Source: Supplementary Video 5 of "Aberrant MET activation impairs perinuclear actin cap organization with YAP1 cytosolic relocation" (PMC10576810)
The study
The authors ask how the receptor tyrosine kinase MET affects actin organisation, nuclear shape and cell movement. They use LoVo, a human colorectal cancer cell line whose own MET is constitutively active without ligand, and compare it with LoVo cells in which MET was knocked out by CRISPR/Cas9.

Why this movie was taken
It shows the MET-knockout cells, alive, as the counterpart to movies of cells with active MET. The method is optical diffraction tomography (60x water-immersion objective), which maps refractive index. Brighter grey means higher refractive index; it does not identify any one protein. The methods name LifeAct-expressing cells, but no separate fluorescence colour is evident in the frames seen. Single greyscale panel. Images were taken every 10 min for 8 h in total, about 50 distinct images, some repeated in the file. Whether each frame is a central plane or a projection is not certain. No clock, scale bar or labels are visible in the first and last frames.

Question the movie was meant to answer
What do the shape and internal structures of living cells without MET look like, and how do they behave over several hours?

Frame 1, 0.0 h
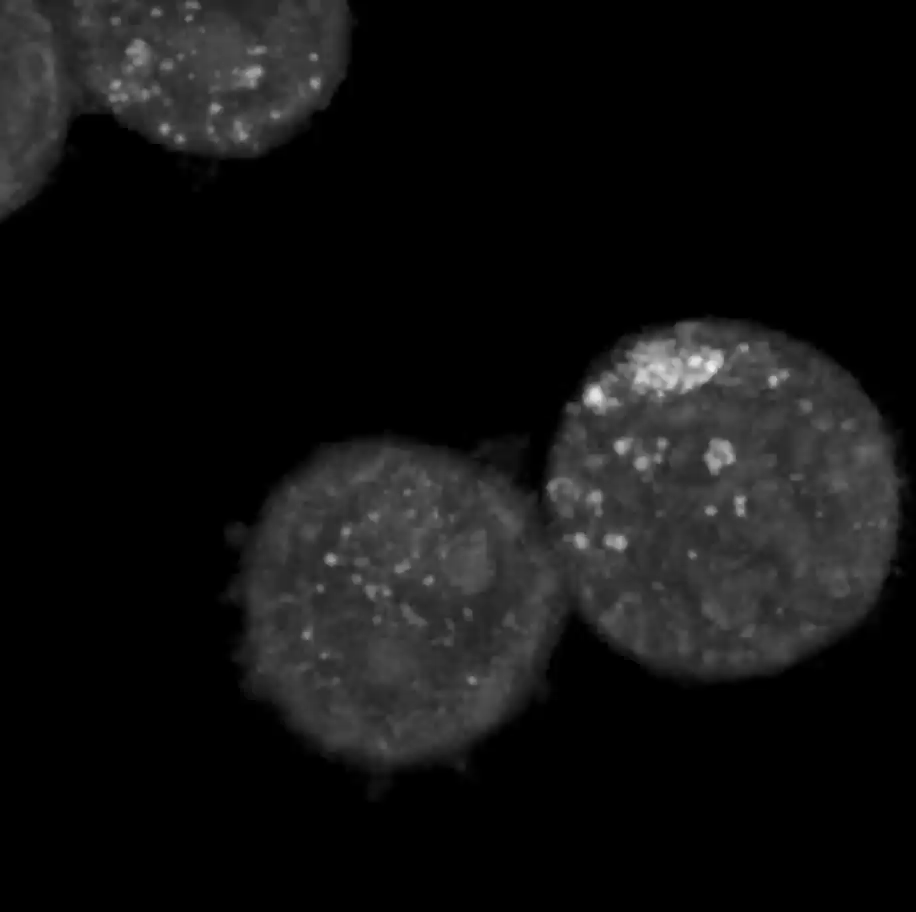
These are LoVo colorectal cancer cells without MET. In the parental line, MET signals constitutively without ligand. In other epithelial cells, active MET works through pathways such as PI3K, Rac and Ras/ERK to build branched actin, remodel adhesions and drive spreading and scattering. The movie asks what shape, internal order and movement remain when that input is gone.

At the start the cells are almost spherical, with no lamellipodium and no clear front or rear. This suggests that cortical tension outweighs adhesion and protrusion, though recent plating or weak attachment could also round them, and one frame cannot tie the shape to MET loss. Actin is not entirely idle, since the smaller cell of the central pair carries short spikes and small bumps around its edge, probably filopodia, retraction fibres or small blebs. The pair touch over a narrow zone, without the broad flattened contact of a mature epithelial junction.

Inside, contrast follows refractive index, so the brightest granules are probably lipid droplets, perhaps with some dense lysosomes. The larger cell packs many against one side of its cortex, while its partner has only small scattered ones. A smooth, moderately dense body in that partner may be a nucleolus, but no nuclear boundary is clear enough to judge nuclear shape.

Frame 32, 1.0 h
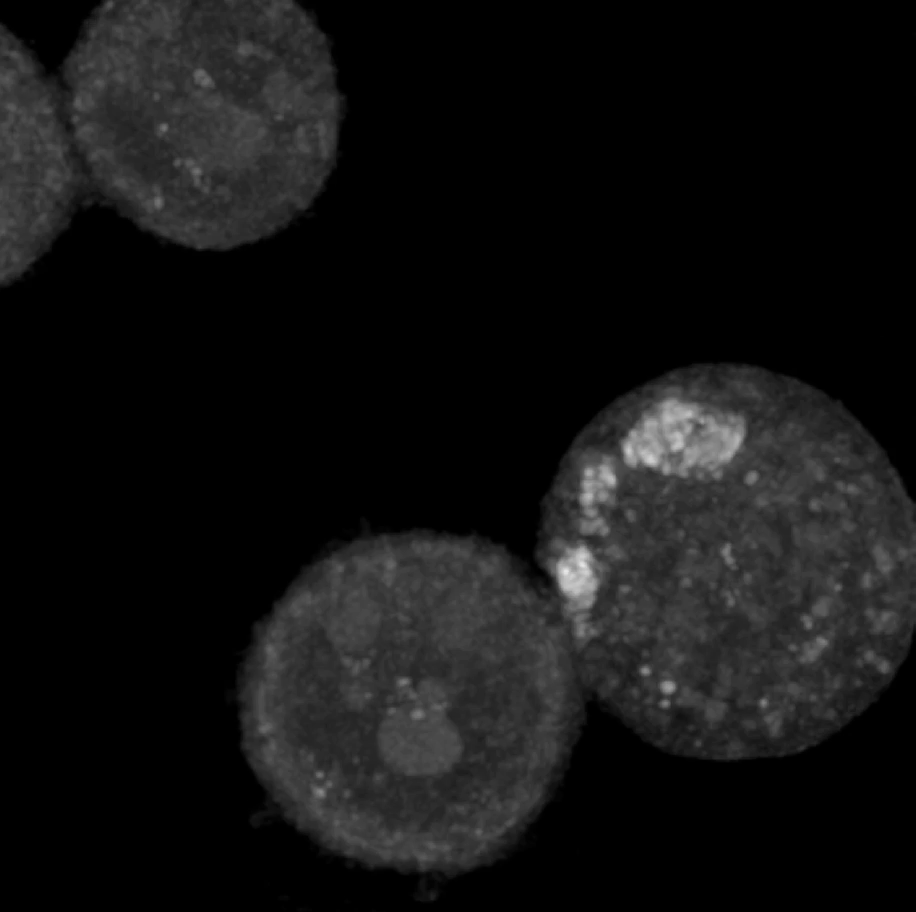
The MET-knockout cells stay round for this hour and no cell forms a lamellipodium, so nothing here looks like spreading or directed crawling. Both groups shift the same way, which fits drift or passive settling better than migration. The central pair stay joined at their narrow contact, and the smaller cell keeps only a few edge spikes.

The larger cell may already be in mitosis. Its cytoplasm looks evenly granular with no less dense nuclear region or nucleolus, although both are visible in its partner in the same images; dense granules could still hide a nucleus. Its diameter grows by nearly a tenth, through swelling, slight flattening or a changed optical section.

Within the first half hour its scattered dense granules gather into three clusters beneath the cortex, the lowest beside its neighbour, and stay there. Microtubule motors may collect them, though a weakly attached cell could also roll.

In the smaller cell, a broad, less dense region now holds one prominent smooth body and fainter ones, probably nucleoli in a large, rounded nucleus ringed by denser cytoplasm; in HeLa and RPE cells nucleoplasm is less dense than cytoplasm and nucleoli denser than both (PMC7732746). Its emergence, and the upper cell's loss of bright granules, may partly reflect a change of focal depth.

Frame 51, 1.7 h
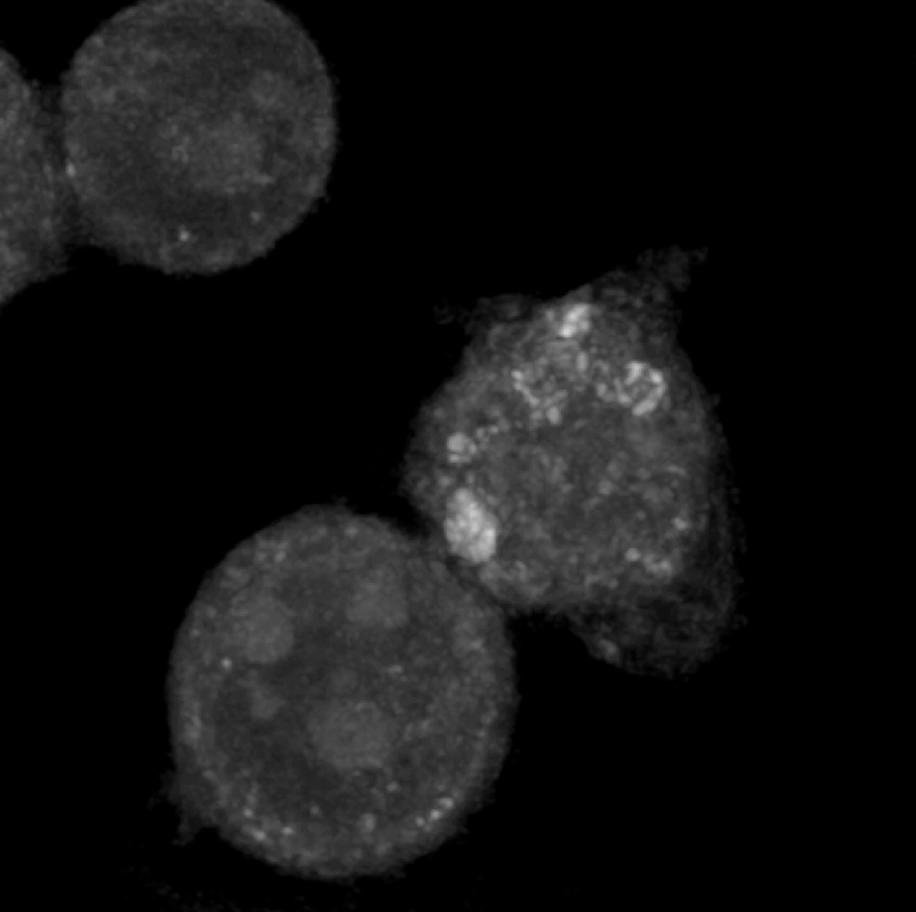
The larger MET-knockout cell abruptly loses its spherical shape, probably as it leaves metaphase and starts to divide. It stays smooth and swollen until 1.6 h, still with no visible nucleus, then within about ten minutes its body shrinks and slightly densifies, while thin, ragged extensions appear on its free side and away from its neighbour. Cortical contraction at anaphase drives blebs from the poles of many dividing cells, and MET-active LoVo cells filmed by the same method in this study throw out similar pale lobes within ten minutes of anaphase. No separating chromosomes or furrow is resolved here, so injury with a collapsing membrane remains possible, although the retained dense cytoplasm argues against complete lysis. Its footprint falls by about a quarter, so simple spreading does not fit.

Its upper granule cluster breaks into smaller clumps, so it was an aggregate of separate granules, while the lowest stays beside the contact. The pair remain joined and both shift, although the upper cells barely move in this last step, so shared drift cannot explain it; the shape change probably pulled or pushed the partner.

That partner stays round with small edge spikes, and several smooth bodies in its less dense centre strengthen the reading of nucleoli in a rounded nucleus.

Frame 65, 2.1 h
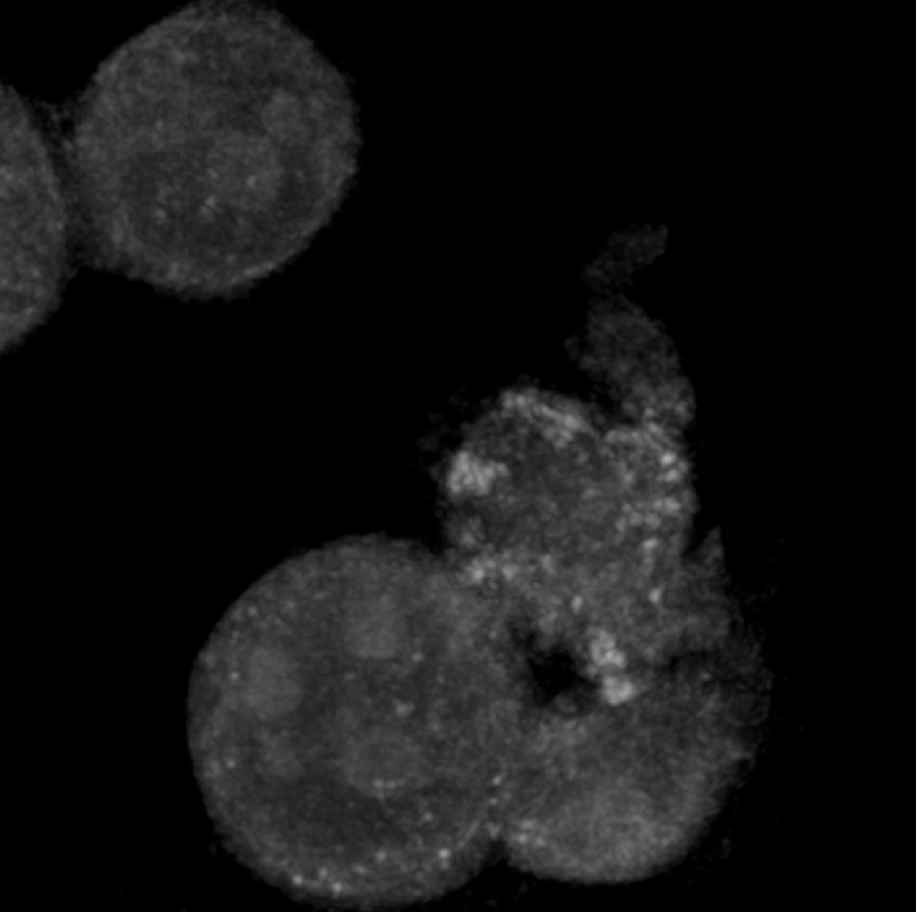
The larger MET-knockout cell blebs violently and probably cleaves in two. Pale, rounded lobes swell out on its free side and remodel every ten minutes, while granules collect on opposite flanks at 1.8 h and the granular body contracts to its most compact at 2.0 h. Actomyosin contraction probably drives cytoplasm out where the membrane has parted from the cortex. Granules mostly stay with that body, but one cluster is carried out with a lobe.

A second dense mass bulges beside the partner's flank at 2.0 h, and by 2.1 h it is a smooth body enclosing a gap with the granular one. No separate cell lay near this side before, so it is more likely a daughter than a neighbour entering the imaged volume, though no chromosome separation or clear furrow was caught and a refilled lobe cannot be excluded. Shrinkage with lobulation could also mark early apoptosis, but a smooth, dense second body is not what fragmentation would produce. Nor does MET loss have to cause the blebbing, since dividing MET-active LoVo cells in this study bleb too.

The partner stays round, joined and intact, with its probable nucleoli still visible, so the disruption is local to one cell.

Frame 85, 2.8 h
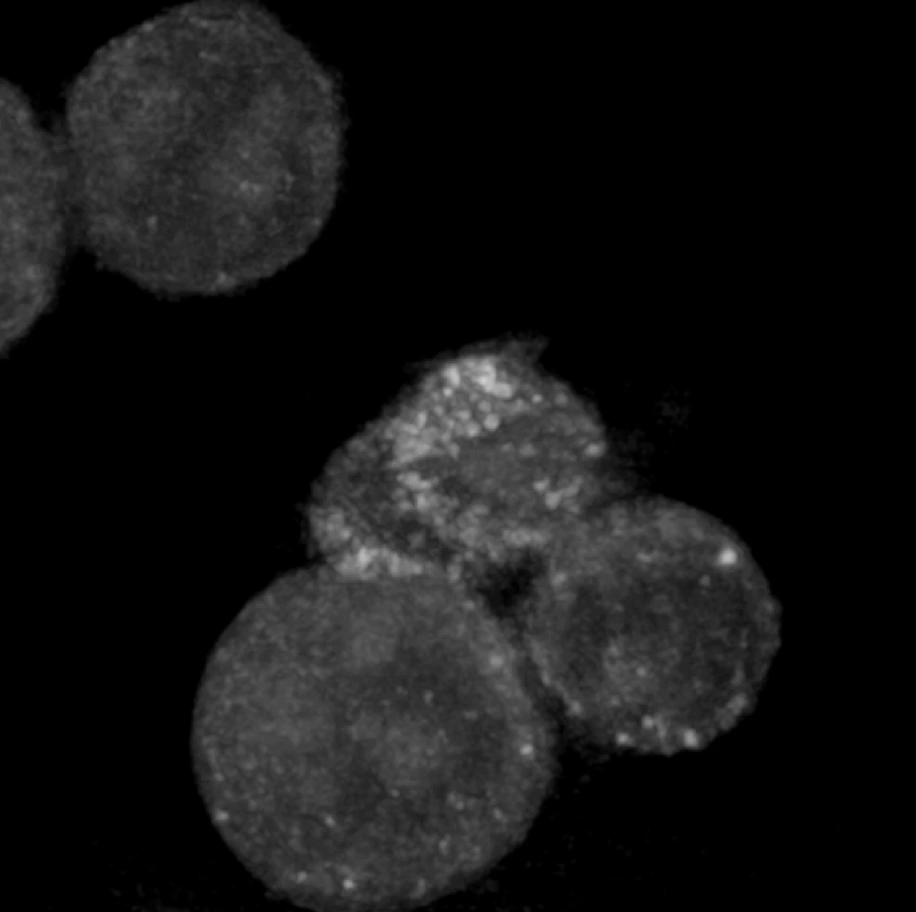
Two round cells now occupy the blebbing MET-knockout cell's place, which is best read as the end of a division. The granular one loses its pale lobes between 2.1 and 2.6 h and becomes compact and rounded, with granules ringing a less dense centre that holds a smooth body, probably a re-forming nucleus with a nucleolus. The cortex has probably reattached to the membrane. By 2.8 h it broadens again, and a granule-tipped lobe spreads along its round partner, so its surface is still remodelling without a clear lamellipodium.

The dense body beside the partner separates by about 2.3 h and becomes a smooth, round cell, the newcomer, with a less dense interior and peripheral granules. At about 2.5 h both bodies are close to two thirds of the former cell's diameter, somewhat below the four fifths expected when a sphere halves its volume, perhaps because the parent was flattened or swollen. Matching sizes favour sisters, although the newcomer has far fewer granules and no chromosome separation was resolved. By 2.8 h it has moved up against the granular cell.

The partner stays round and intact.

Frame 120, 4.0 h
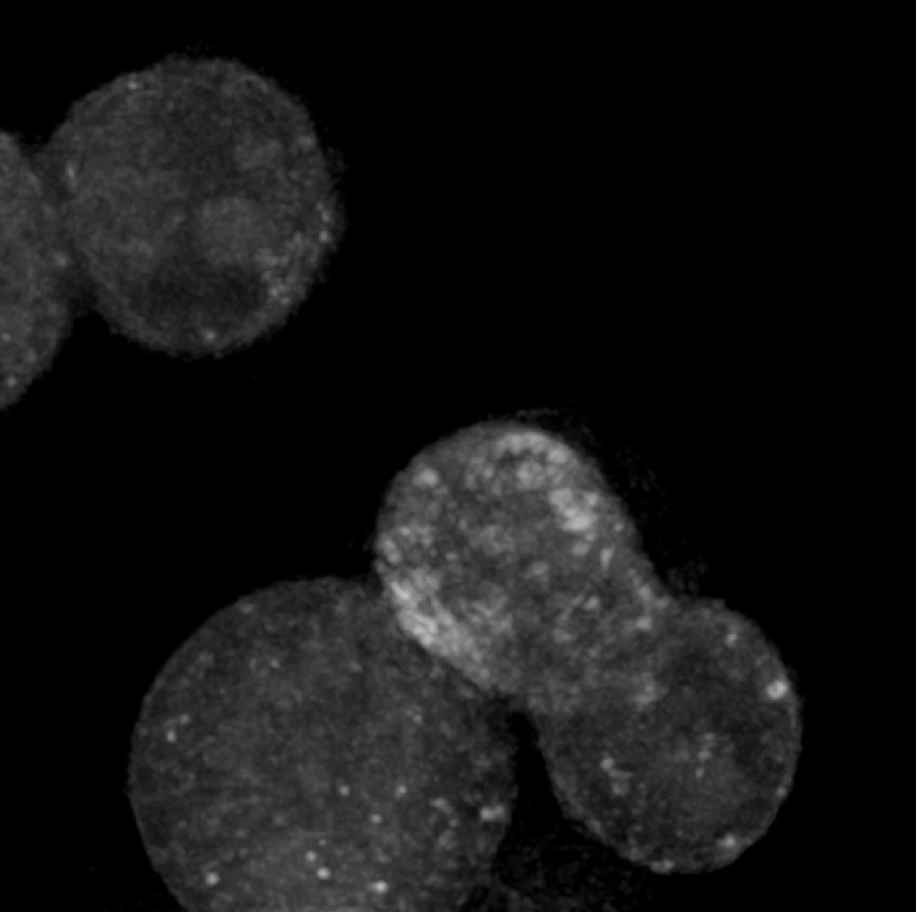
The large round partner probably enters mitosis. Its nucleoli are still clear at 3.0 h, fade at about 3.1 h and are gone with the less dense nuclear region by 3.3 h, and its diameter then rises by about 6% by 3.5 h. Nucleolar disassembly and nuclear envelope breakdown would mix the contents into the even texture it now has; a focus change is unlikely, because the upper cell's nucleoli become clearer over the same images. The widening could be swelling or slight flattening.

The granular cell meanwhile settles and builds a broad contact with the newcomer. By 3.0 h its granule-tipped lobe is gone and it is a smooth sphere again, so that lobe was a transient bulge, not the start of spreading. From about 3.6 h its flank bulges toward the newcomer, and by 4.0 h the cell is elongated, the gap among the three cells has closed and the boundary with the newcomer is hard to trace. Growing adhesion, probably cadherin-based, could pull the surfaces together; active MET loosens such junctions in other epithelia. Overlap in depth could look similar, and nothing shows fusion. Its granules collect at two sides away from the new contact, then partly disperse.

The upper cell, which touches a neighbour at the edge of the field, stays round. No lamellipodium appears, and movement is mostly local rearrangement plus shared drift.

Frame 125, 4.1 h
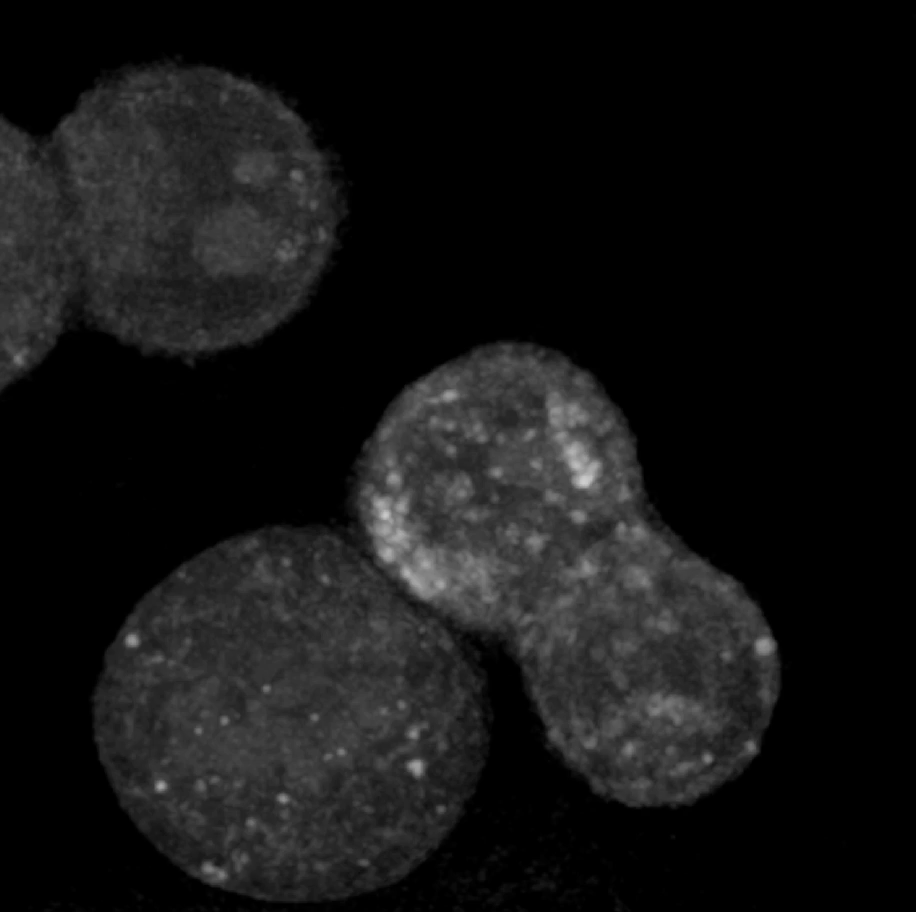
The granular MET-knockout cell rounds up again within ten minutes but keeps its broad contact with the newcomer. A clear waist now separates the two rounded bodies, and part of a curved boundary can be followed between them, which strengthens the reading of two adherent cells over overlap in depth or fusion. Cortical tension probably rounds each free surface while adhesion holds the shared one. The cell's flattened contact with its larger partner also persists, and that partner still shows no nucleolus or nuclear region, so it is probably still in mitosis.

All three cells shift together toward the upper pair, which barely moves. Weak attachment to the substrate would let the trio move as one, and without any lamellipodium nothing suggests directed crawling.

The granules beside the partner stay clustered and a second bright clump persists on the opposite flank, while fewer line the free surface between them. A less dense centre with a smooth body reappears, probably nucleus and nucleolus, so rotation or a changed focal depth may explain much of this rearrangement.

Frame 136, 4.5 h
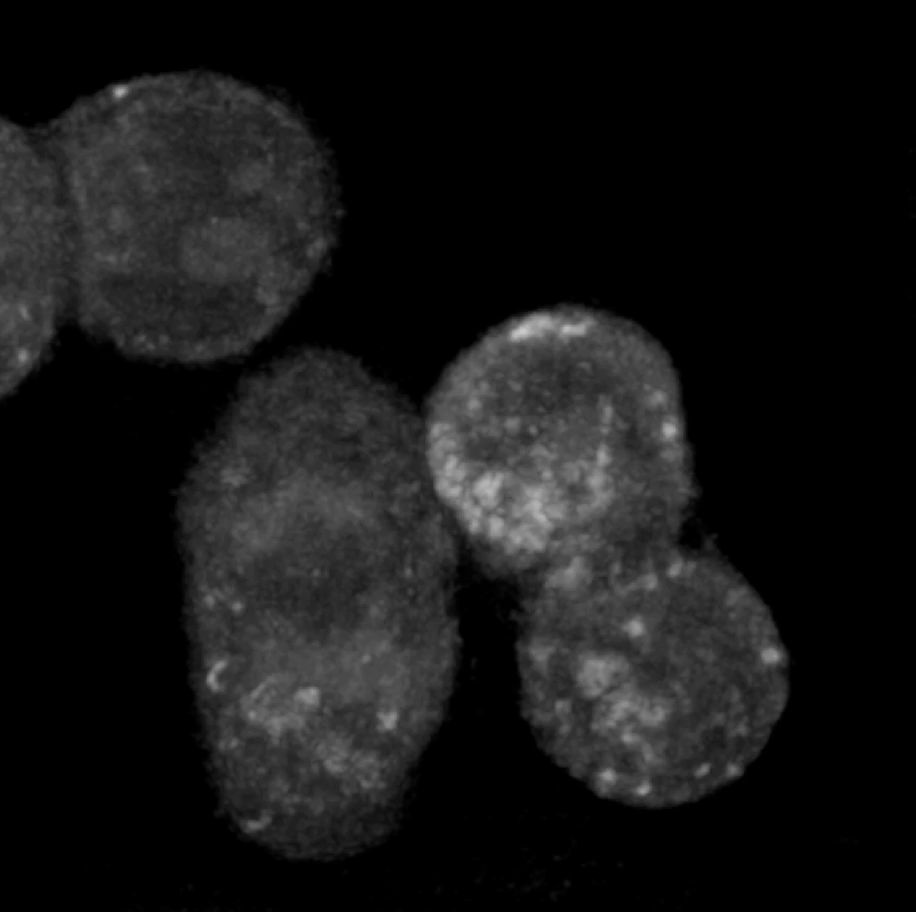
The larger round partner is very probably in anaphase. It stays nearly spherical until 4.3 h, then within about ten minutes lengthens by roughly a third and narrows by about a quarter. Two faint, denser bands now cross it on either side of a less dense middle, as expected if separated chromosomes flank the spindle midzone and the spindle is stretching the cell. A MET-active LoVo cell filmed by the same method in this study shows the same paired bands just before it splits, so this stage looks alike with and without MET. The partner's nucleoli had disappeared by 3.3 h, a little over an hour earlier, so part of its later roundness was probably mitotic rounding rather than an effect of MET loss. No cleavage furrow is visible yet. Its granules gather as clumps toward one end.

The stretching cell reaches toward the upper pair, and its broad, flattened contact with the granular cell narrows. The granular cell also rounds away from the newcomer, deepening their waist, while its granules crowd toward both neighbours around a less dense centre, probably the nucleus. So the broad contacts are not yet stable junctions.

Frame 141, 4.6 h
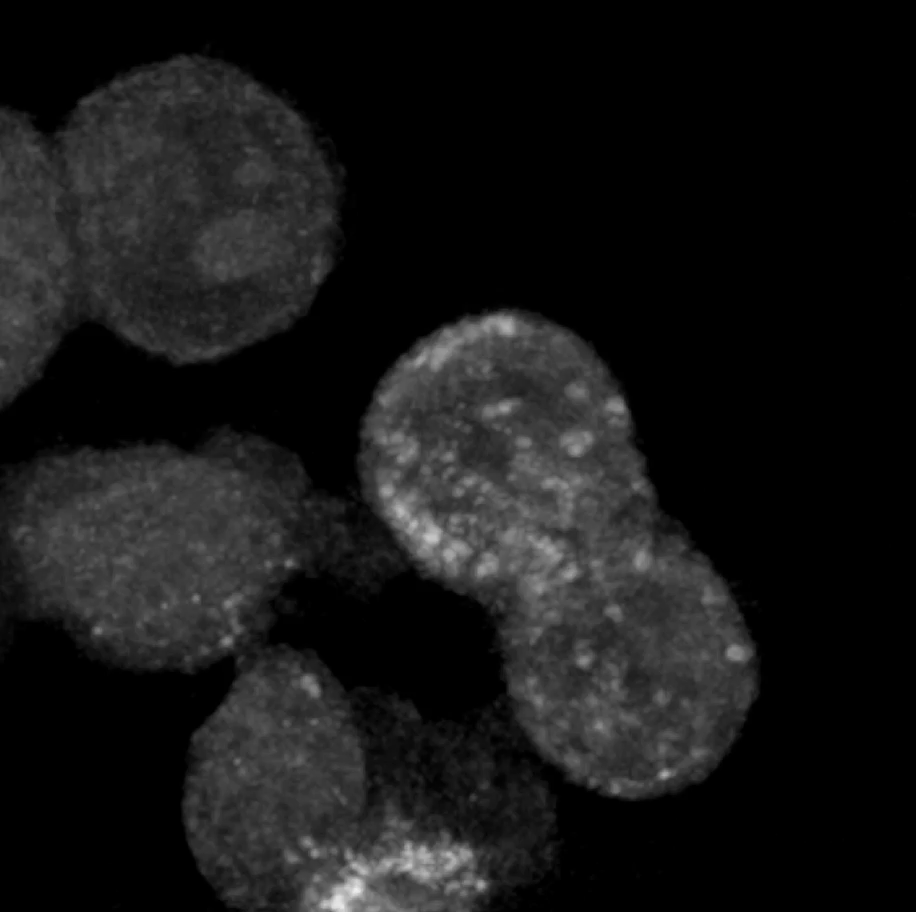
The larger partner has probably completed most of its division within this ten-minute interval. The stretched cell gives way to two smooth, denser bodies, set roughly along its former long axis and meeting only at a narrow neck, as expected after a furrow has cut through the midzone. No furrowing stage was caught, but injury is unlikely, because a MET-active LoVo cell in this study goes from the same paired bands to two blebbing bodies between consecutive images.

Pale lobes bulge beside both bodies, probably blebs; in other dividing cells, these relieve pressure as the actomyosin ring contracts. Since MET-active cells form them too, they need not reflect MET loss. Very bright granules lie beside the lower body. They may be the parent's granules, already biased to that end and now compacted, or belong to a neighbour.

Lobes plus a smooth, granule-poor body echo the granular cell's episode at 1.7–2.1 h, making it likelier still that the newcomer was its daughter.

The granular cell loses its broad contact with the partner, leaving only a pale lobe between them. It stays joined to the newcomer, stretches toward it, and their boundary blurs again.

